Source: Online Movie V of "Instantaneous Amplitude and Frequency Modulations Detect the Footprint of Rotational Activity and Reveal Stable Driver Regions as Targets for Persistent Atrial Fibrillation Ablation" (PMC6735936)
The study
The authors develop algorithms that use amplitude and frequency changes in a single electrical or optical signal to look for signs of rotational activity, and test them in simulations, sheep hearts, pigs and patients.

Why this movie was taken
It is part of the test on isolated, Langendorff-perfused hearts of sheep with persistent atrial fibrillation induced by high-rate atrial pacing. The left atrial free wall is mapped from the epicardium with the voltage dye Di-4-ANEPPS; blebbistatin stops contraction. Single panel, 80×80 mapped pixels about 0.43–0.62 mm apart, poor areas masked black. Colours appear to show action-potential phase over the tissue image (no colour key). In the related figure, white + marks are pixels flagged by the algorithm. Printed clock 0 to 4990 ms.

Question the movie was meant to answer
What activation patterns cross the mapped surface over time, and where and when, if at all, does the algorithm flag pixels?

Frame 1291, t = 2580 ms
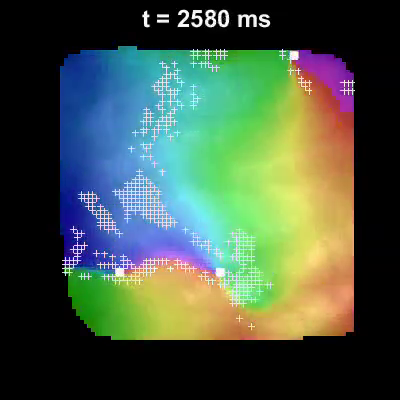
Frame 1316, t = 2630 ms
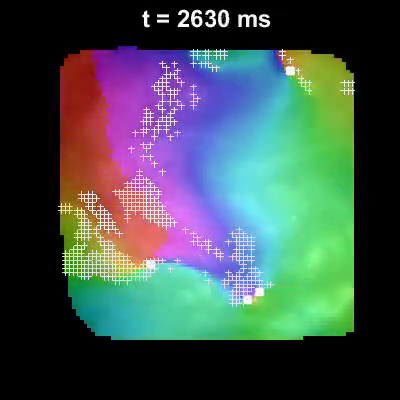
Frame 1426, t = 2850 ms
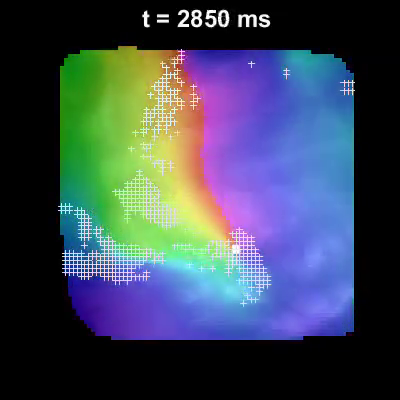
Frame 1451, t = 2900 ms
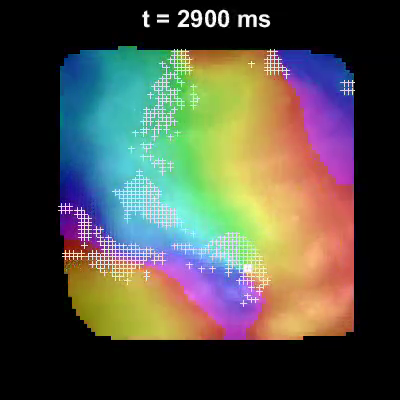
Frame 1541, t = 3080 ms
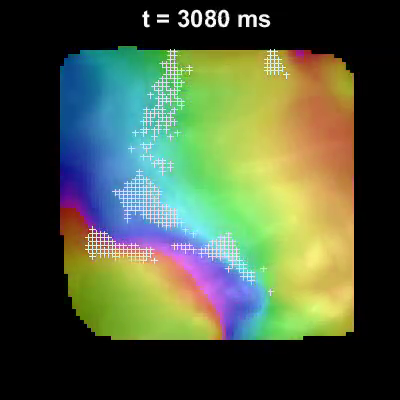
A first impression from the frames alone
A nearly unchanged group of flags stays on the left wall for over 500 ms without a pivot, about twice the usual dwell, before the circuit moves there. Seen: the upper strand and left-wall patch keep almost the same outline from about 2570 to 3080 ms while three or so wavefronts cross them and the marked pivot stays on the lower line. A pivot reaches the strand at about 3140 ms and then climbs it. My notes put typical flag dwell near 270 ms, so a single fixed window after one event does not easily explain this. Inference: these myocytes may have a continuing beat-to-beat change in amplitude or interval (alternans, slow recovery, weak coupling) that later lets the wave tip lodge there. Alternatives are a longer or forward-looking analysis window, repeated re-flagging by the nearby meandering core, or chance overlap.

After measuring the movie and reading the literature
Early flags are probably filled in afterwards
In a fibrillating sheep atrium, marked pixels that seem to wait over half a second for the rotating wave are probably a product of the software, whose published rule marks a whole run of about four beats, from its first beat, once the run has qualified; the raw signals needed to prove this are not available.

The deciding tests, a past-samples-only rerun and the voltage amplitudes, could not be run: the movie carries phase colours only. What follows rests on timing and on the printed rule.

In this isolated sheep heart with persistent atrial fibrillation, a circuit pivots along a lower line of the left atrial wall and moves to the upper left wall at about 3.15 s. The flagged patch waiting there is real: 102 pixels switch on at a median 2490 ms and off at 3150 ms, with a steady outline. The closest any pivot came before 3130 ms was a median 16 mapped pixels; the strand was less isolated. The dwell is long but not exceptional: 24% of 2322 flag bouts last 600 ms or more.

The best explanation is the way flags are drawn. The rule asks for at least four cycles of rising rate with amplitude change, or two cycles with both high, and the authors' figure shades the qualifying run from its first beat. A plotted pixel from this same movie is highlighted for several beats before its pivot. An example patch pixel fits: four cycles of 174, 177, 159 and 158 ms, then 119 ms as the core arrives. In 5 of 5 movies, pivots are near in 39-56% of long flags in their last quarter, against 9-14% in time-shifted controls, and at about or below control level before onset.

Several counts go the other way. A pivot came within 3 px of only 65 of 102 patch pixels. In 44-61% of long flags no pivot is near in the last quarter. Measured intervals are not strictly shortening in patch or strand, 1030 of 2383 bouts look shorter than two cycles, and shortening is irregular in s008 and s005. Coarse sampling and my detector may be responsible; that is untested. I put retrospective marking at 85%.

A lasting tissue defect is not needed and has no support from beat timing, since the unflagged left wall behaves similarly. Amplitude or duration alternans remains untested.

One small residue: the authors ascribe the rising rate to an approaching core, yet in this single event the core did not approach over 2500-3120 ms, then jumped from 25 to 4 px within 20 ms. The left wall sped up, the centre and right hardly changed, and a neighbouring ring slowed, so no regional mechanism is established.

The file matches Online Movie VI, sheep 2, better than Movie V. Flag timing in these movies should not be read as early warning without a causal rerun.

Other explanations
(1) Lasting local abnormality (alternans, slow recovery, weak coupling) that later captures the tip: about 8%; its amplitude and action-potential-duration forms are UNTESTED. Against: patch intervals (188, 185, 166, 177, 175, 158, 161, 120, 168, 189 ms) show no sustained two-beat alternation, and the unflagged left wall (181, 173, 171, 174, 168, 161, 173, 148) is similar. The rule itself implies some amplitude change, so a local change is not excluded; what is unsupported is that it persisted or made the tip lodge. (2) Repeated re-flagging by the nearby core: under 5% for the patch (closest approach median 16 px, near-synchronous onset and end); not excluded for parts of the strand (closest approach 4-19 px; pivot resident there from about 3250 ms). (3) Chance overlap: unlikely; last-quarter pivot rates 0.39-0.56 against 0.09-0.14 in 5 of 5 movies, using one random time shift per bout and non-independent pixels. (4) Frozen frames: excluded, phase colours and clock advance under the flags. (5) Doppler effect from an approaching core: not supported in this one event. Distance to patch centre does not fall over 2500-3120 ms (rank correlation +0.31, 62 autocorrelated frames), then goes from 25 px at 3130 to 4 px at 3150 ms.

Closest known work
Nearest, opened: PMC6735936, the source. Same: flags run over several accelerating cycles before the pivot, attributed to the Doppler effect of a drifting rotor. Left as new: only the timing of this patch and the lack of core approach in one event. PMC6121112, opened: simulations in which slow recovery of excitability promotes breakup of re-entry; background for the tissue rival, no optical flags, ventricular emphasis. PMC6139329 and PMC6516663: search abstracts only, on fibrosis/wavelength and core location in modelled atria, and alternans in ventricular fibrillation; neither tests advance flags.

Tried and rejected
First flag detector fragmented bouts (median 210 ms); replaced by smoothing and gap closing (median 390 ms), so dwell depends on the detector. Rate alternation in the patch: none sustained. Steady approach of the core: none. The ring beside the patch went the other way (+30 ms); perhaps the moved core disturbed its last beats, untested. Not run because raw signals are absent: causal rerun, amplitude, action-potential duration.

